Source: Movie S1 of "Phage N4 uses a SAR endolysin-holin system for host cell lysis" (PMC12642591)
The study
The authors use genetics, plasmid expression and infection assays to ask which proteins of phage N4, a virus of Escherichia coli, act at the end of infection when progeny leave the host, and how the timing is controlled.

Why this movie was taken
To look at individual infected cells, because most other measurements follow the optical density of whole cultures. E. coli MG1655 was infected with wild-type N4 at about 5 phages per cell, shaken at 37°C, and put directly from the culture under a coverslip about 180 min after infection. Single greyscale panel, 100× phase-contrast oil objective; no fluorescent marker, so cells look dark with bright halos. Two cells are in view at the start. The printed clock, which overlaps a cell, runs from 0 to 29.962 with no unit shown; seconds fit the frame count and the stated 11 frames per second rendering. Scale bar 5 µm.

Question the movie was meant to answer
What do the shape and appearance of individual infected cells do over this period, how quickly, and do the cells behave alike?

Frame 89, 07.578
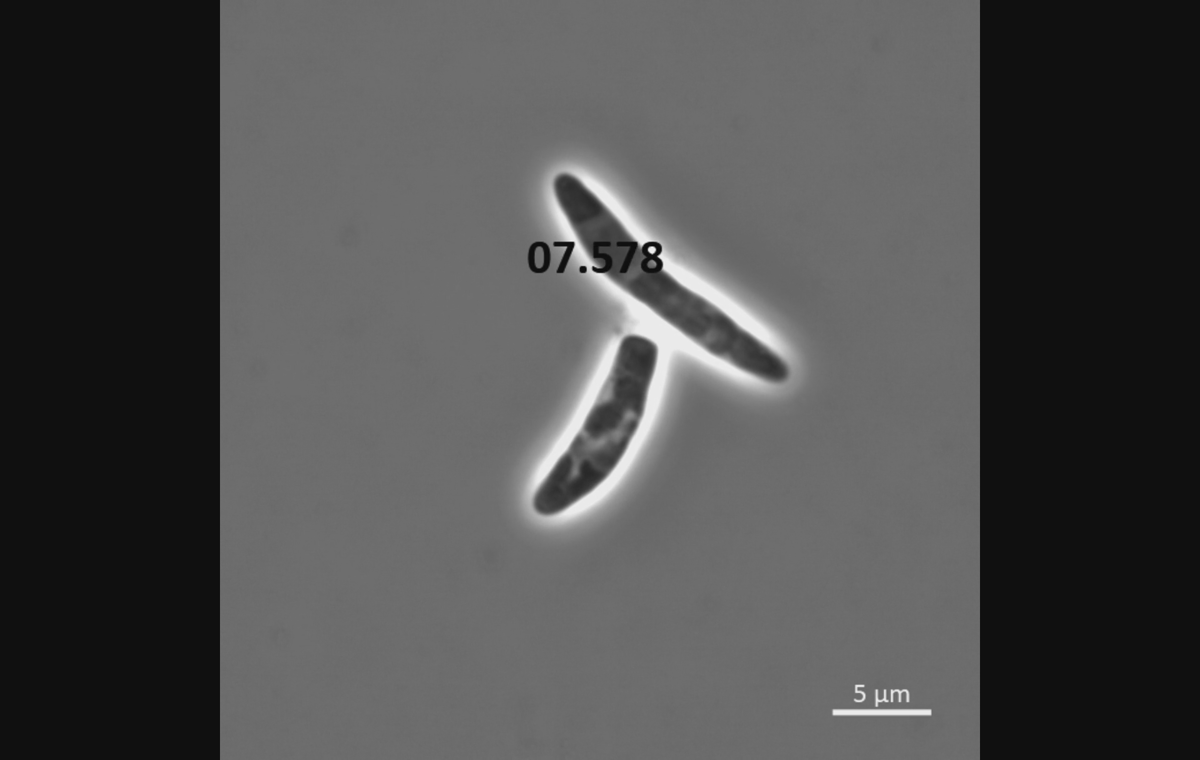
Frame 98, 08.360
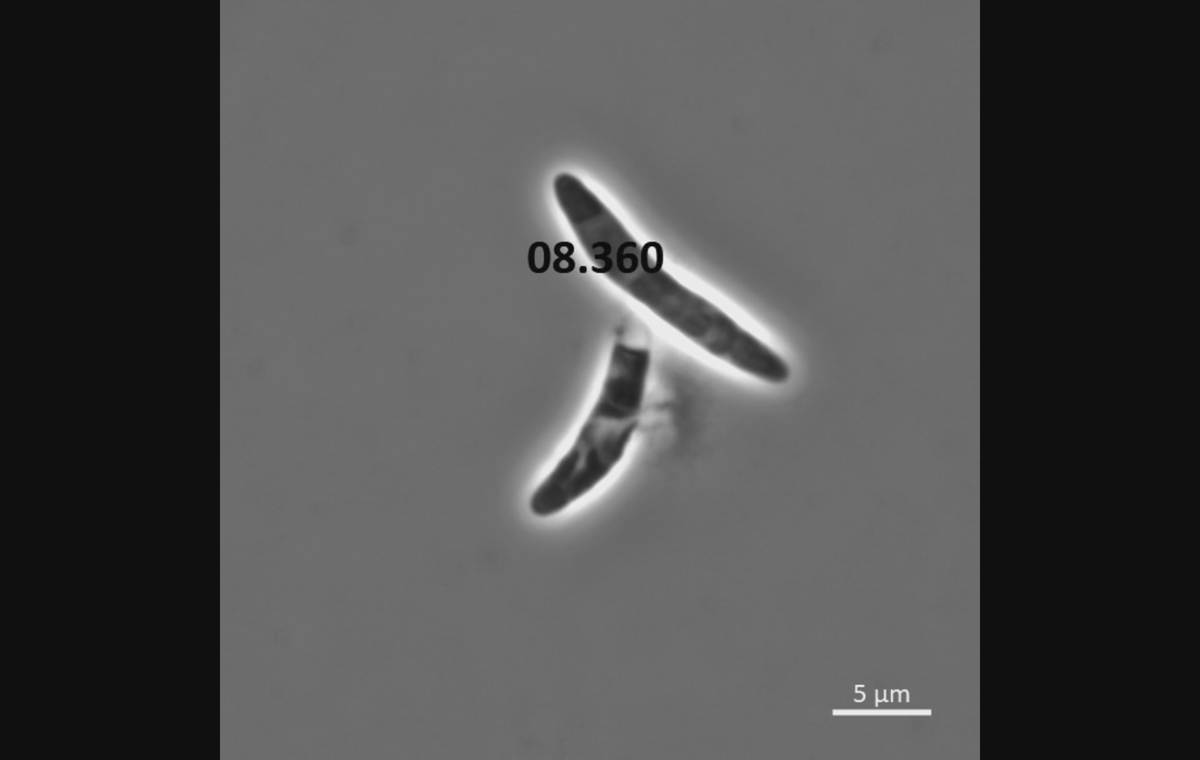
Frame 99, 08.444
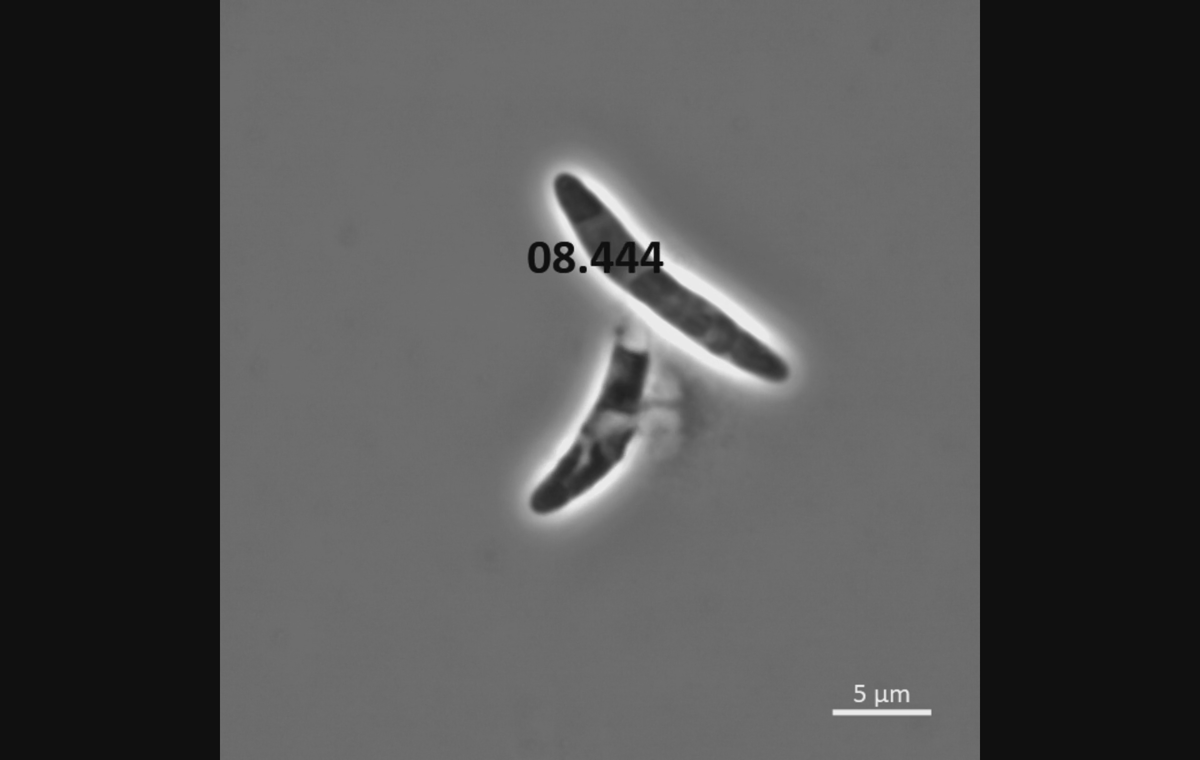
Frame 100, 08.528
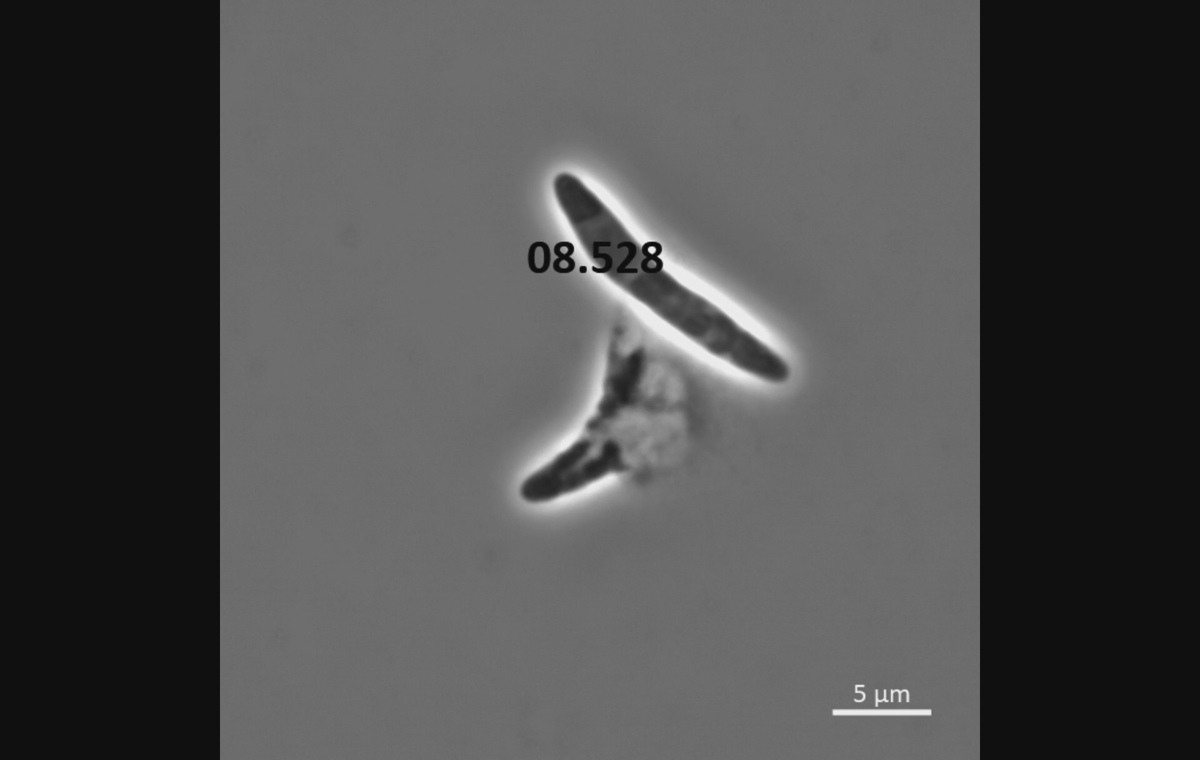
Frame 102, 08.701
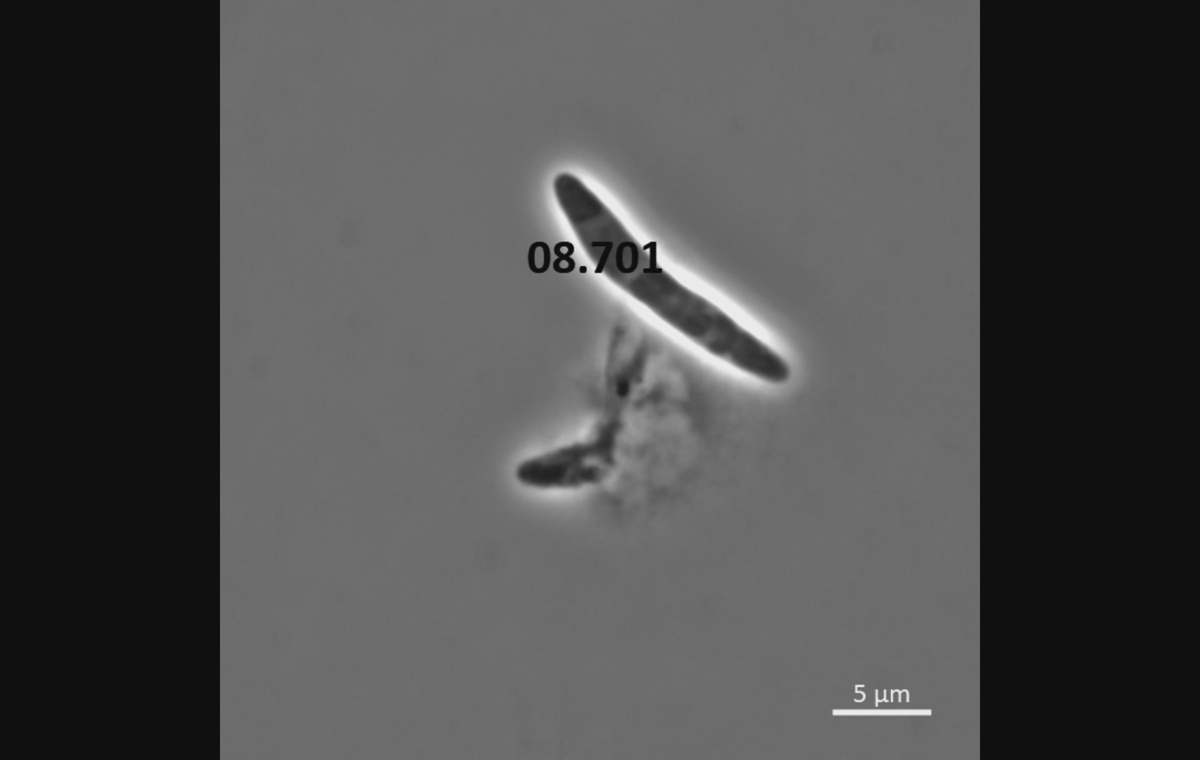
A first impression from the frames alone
The wall opens on the convex flank, next to an internal pale gap, not where a uniform bent tube carries most stress. Seen: the first outflow comes from the convex side near mid-cell, beside the pale gaps that widened and merged before rupture, and the tear then runs along that flank. Established: in a uniformly thick bent pressurised tube, hoop stress is slightly higher on the concave side, and MreB-directed wall synthesis in E. coli tends to favour inwardly curved regions. Inference: the site was probably set by local wall weakness rather than overall geometry. Candidates are less wall repair on the convex side, locally concentrated muramidase, or a future division site. The pale gap may mark where the envelope or inner membrane had already changed, so internal structure could predict the breach position.

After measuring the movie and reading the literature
Dying bacterium bursts sideways beside a pale pocket
One phage-infected bacterium broke open on the outer side of its bend, near the tip of a pale internal pocket that darkened about 0.2 s earlier, but the only other filmed cell broke on its initially inner side, and two cells are too few to say what sets the place.

Two limits come first. Only two lysing cells were filmed, one per movie, and nothing marks the wall, the endolysin or the division machinery. Breach position can be described here; its cause cannot be tested.

The curved S1 cell shortens, one pole pulls back and the body swells. Pale pockets inside it brighten. At frame 96 one dark blob appears outside the convex flank, where the halo falls 101 grey levels in a single frame while the concave patch does not fall. The opening spreads along that flank and the cell folds about its inner side. The first reader had the side and the tear right.

The position needs correcting: about a third of the length from the retracting pole, at the shoulder of the swelling, not mid-cell. The breach is close to a pale pocket, but so is 27-52% of that flank, and an equally bright gap on the concave half did not open. Adjacency alone says little.

Timing is the more interesting part. Two frames before outflow, the tip of the convex pocket darkened by about 31 levels, the strongest darkening in the cell interior, 0.8 um from the breach. Registering the cell body leaves it unchanged. But much smaller darkening had been occurring at that place as the spot moved, and the interior changed elsewhere in the same frame. I infer that material had begun to shift into the failing spot, so this looks like the start of rupture, not a forecast. It is one event, and the other movie is too slow to test it.

In S2 the cell is also curved, also pulls back one pole and also has pale bands, but its contents leave from the initially concave flank. That rejects a strict convex rule (1 of 2) but not a bias, and that flank had bulged outward before it broke. The axial origin in S2 is too uncertain to test gaps or width.

The best reading, at about even odds, is broad wall weakening by SAR endolysin, then failure at one weak point. The weakness is inferred.

The paper describes pole contraction and rapid lysis and says nothing of breach side or pockets; its Fig. 1A shows the S2 cell. In lambda, rupture sites have been scored and correlate with holin rafts, which often come with plasmolysis-like pale spots. What is left here is two N4 events on opposite flanks and one sub-second precursor. Many cells filmed this fast, with pockets scored blind before rupture, would decide it.

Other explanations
1. Pale pockets mark changed envelope and predict the site (about 20%). For: S1 breach near a gap tip, with sudden darkening two frames before outflow; in lambda, phase-light spots accompany holin rafts that correlate with lysis site. Against: no closer than chance in S1 (27-52% of flank as close). In S2, over an origin sweep and three thresholds, 14-94% as close. An equally bright concave-half gap did not open. N4 has a pinholin, not a large-hole holin.
2. Local outward kink or shoulder of the flank (about 15%). For: with coarse smoothing the highest convex-flank curvature sat at 0.32-0.33 of length in 8 of 10 frames 86-95. Against: finer smoothing often put it at 0.41, and the kink did not sharpen before rupture (0.40 at frame 86, 0.32 at frame 95).
3. Overall bend: stress or less repair on one side (about 10%). For: S1 breaks on the convex side; MreB is enriched at negative Gaussian curvature. Against: S2 breaks on the other flank, though that flank had gone from -0.22 to +0.20 um mean outward deviation, while still less convex than its lower flank (0.55). My torus estimate gives about 10% more hoop stress inside, less than the 25% width variation in S1.
4. Future division site: cannot be tested, no label and no clear constriction.
5. Imaging artefact or neighbour contact (under 5%): the neighbour lies at the pole, not at the breach.

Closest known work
PMC10865782 (opened in part) is nearest: lambda lysis in E. coli MG1655. Same: site of rupture scored per cell at poles or sidewall; uniform rod-to-sphere change with secreted endolysin; holin rafts correlated with lysis site in 65% of cells; phase-light spots like plasmolysis bays with a raft in 33 of 46 raft-forming cells. Differs: large-hole holin, mostly polar rupture, frames of 2 s or longer in the raft imaging; convex or concave side not scored in passages read. Left as new: two N4 sidewall events at sub-second resolution, on opposite flanks, and one pocket darkening about 0.17 s before outflow.
PMC9239132 (opened): Mu SAR endolysin, round versus rod cells, no breach site in passages read. PMC6052060 (opened): MreB and curvature, no lysis. PMC8372035 (opened): beta-lactam lysis; my search words matched only its references.

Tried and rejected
Strict convex-side rule: fails in 1 of 2 cells. Breach at the widest section: S1 45th percentile; S2 30th-88th percentile over the origin sweep, so no conclusion (my central S2 estimate, 91-99th over the frames measured, depended on the assumed origin). Breach nearest a gap: not better than chance in S1, undecidable in S2. Whole-cell movement as the cause of the frame-94 darkening: rejected by registration. Interior precursor in S2: strongest change at frame 60 is 1.43 um from the assumed breach, 21% of interior as close, which does not support the pocket reading. Sharpening kink before breach: not seen. First segmentations lost half the cell or failed and were replaced by closed masks checked by overlay.

